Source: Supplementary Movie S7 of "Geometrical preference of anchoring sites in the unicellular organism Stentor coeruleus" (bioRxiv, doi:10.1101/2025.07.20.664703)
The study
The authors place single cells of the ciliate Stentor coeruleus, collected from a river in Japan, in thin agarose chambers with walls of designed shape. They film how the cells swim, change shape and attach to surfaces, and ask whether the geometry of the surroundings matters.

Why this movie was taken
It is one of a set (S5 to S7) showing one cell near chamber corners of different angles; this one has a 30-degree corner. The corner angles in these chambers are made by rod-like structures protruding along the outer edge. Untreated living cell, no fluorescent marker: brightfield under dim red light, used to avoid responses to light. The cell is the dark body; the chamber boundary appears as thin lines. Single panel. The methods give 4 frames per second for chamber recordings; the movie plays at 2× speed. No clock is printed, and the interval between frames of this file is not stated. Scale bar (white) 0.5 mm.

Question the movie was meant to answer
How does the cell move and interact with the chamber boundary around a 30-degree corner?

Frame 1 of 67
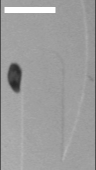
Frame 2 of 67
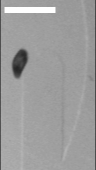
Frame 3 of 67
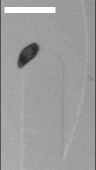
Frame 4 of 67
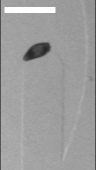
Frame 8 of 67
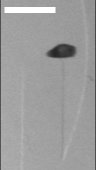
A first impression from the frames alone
All large turns have the same handedness, and the cell keeps a boundary on its right as viewed. Seen: as viewed, the heading turns clockwise around the rod tip and into the wedge. In the turnaround the dark posterior also swings clockwise, past the outer-wall side, and the final alignment on exit continues that way. The heading makes roughly one full loop, and only small swings of about 10 degrees or less go the other way. The nearest guiding surface is on the right of the travel direction first (rod), on the way in (rod) and on the way out (outer wall). Known: Stentor is a chiral cell, with a spiral oral band and asymmetric ciliary rows. Inference: wall-following and escape turns may share one handed bias, so the cell would leave a dead end along the opposite wall. One cell cannot separate bias from the path the geometry imposes.

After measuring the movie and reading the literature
One cell's clockwise loop is not fixed handedness
In this clip a Stentor cell makes almost one full clockwise loop with a wall on its right, but in none of four other movies that could be scored were all large turns clockwise, so a fixed turning direction is not supported, although a milder tendency to keep walls on the right is not ruled out.

First, what could not be tested: no mirror-image chamber, entry from the other side, cell height or ventral marker is available, and it is not stated whether the clips show different cells. The cause is therefore untested.

What is seen, in one cell. It rounds a rod tip, enters the wedge, slows, backs up, rounds into a ball, turns about and leaves. The axis rotates 350 degrees net, 397 clockwise against 47 anticlockwise. The outline is almost round in the turnaround, but the dark posterior sweeps clockwise through about 187 degrees between frames 47 and 59. Two details were wrong: heading drifts 30 degrees anticlockwise during the retreat, and deep in the wedge walls are close on both sides.

A fixed turning direction repeats in 0 of 4 other scorable movies. S3 rounds two of two rod tips anticlockwise with the wall on its left, then reverses at an open wall and follows it on its right. S6 has the wall on its right, like S7, but turns anticlockwise by 115 degrees. S10 turns both ways, mostly anticlockwise; S11 reverses anticlockwise.

Wall side is less clear and partly favours the first reader. Five of six wall-following sequences begin with the wall on the right (S6, S7, and printed S5, S8, S9); only S3 begins on the left. That is within chance for six chosen clips, but a mild side bias is not excluded.

The better account is the paper's: a wall-following Stentor stops spinning and its tilted oral plane pushes it toward its ventral side. Such a cell hugs walls on that side and rounds convex ends in that sense. The shape test is mixed. In S7 the flatter side faces right before and after the turnaround, and in late S3 it changes with the wall; in S6 and in early S3 it faces away, possibly because a bent tail dominates. I do not rely on it.

One feature is left over. Following the corner would need an anticlockwise turn, yet S7 turns clockwise and takes up the opposite wall. Area and optical density fall, so tilt may contribute. With one readable event, chance explains it too.

Fig. S9C plots this path. The nearest opened papers, the source preprint and PMC5832702, show no handedness in the passages read; Fig. S11 itself stayed unopened. The description is mostly right; the proposed fixed bias is not supported.

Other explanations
1. Fixed one-handed turning: 0.03. For: 350 deg net in S7 (1 of 1). Against: 0 of 4 other movies.
2. A milder bias to hold the wall on the right (ventral side tending to one side, possibly set by floor or ceiling): 0.15. For: 5 of 6 wall-following sequences start with wall on the right, plus S11 after transition. Against: S3 left then right; 5 of 6 is within chance (two-sided sign test about 0.22), illustrative clips were chosen by the authors, and cells may not be independent. Not excluded.
3. Path wholly imposed by geometry, no body-side effect: 0.17. For: a rod tip kept on the right can only be rounded clockwise. Against: the wedge turnaround was opposite to the corner-following sense.
4. For the turnaround step alone: random sense, or an out-of-plane flip whose projection looks clockwise, about 0.4. For: area and optical density fall; S3 shows reversals with little in-plane swing. Against: the posterior sweeps continuously by about 187 deg. This overlaps with the readings above and is not part of their sum.

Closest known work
Nearest: the source preprint 10.1101/2025.07.20.664703 (opened): same cell, same path, ventral-torque mechanism. What is left as new is only that the turns are counted by sense and wall side, and that the count does not support a fixed handedness.
PMC9663998 (opened, keyword passages): Stentor behavioural modes and chamber geometry; passages returned report no turn bias.
PMC5832702 (opened, keyword passages): Tetrahymena leaving a dead end between plates, mostly hydrodynamic with symmetric tracks, some avoiding reactions; same kind of escape, different species, no contraction turnaround in the passages read.
PMC4052044 (search opening only): Paramecium retreating from a capillary too narrow to turn; same retreat, no turn.
PMC4541324 (search opening only): Paramecium self-bending in narrow channels; related reversal.
PMC6284593 (search opening only): ciliate sliding and cell shape; not handedness.

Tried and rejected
Axis tracking through the turnaround: ambiguous when nearly round. In a check the tracker kept the wrong front end after frame 52 (net 169, not 350 deg), so the dark posterior was the independent check. It lost polarity in S3 and S11; their net angles are not used, and bow signs there were corrected by travel direction. Flatter side as a ventral marker: mixed (against in S6 and early S3), so not relied on. Wall-side count in Fig. S4: too coarse. S1: one frame in three, not scored. Separating contraction from tilt by area and optical density: not decisive.

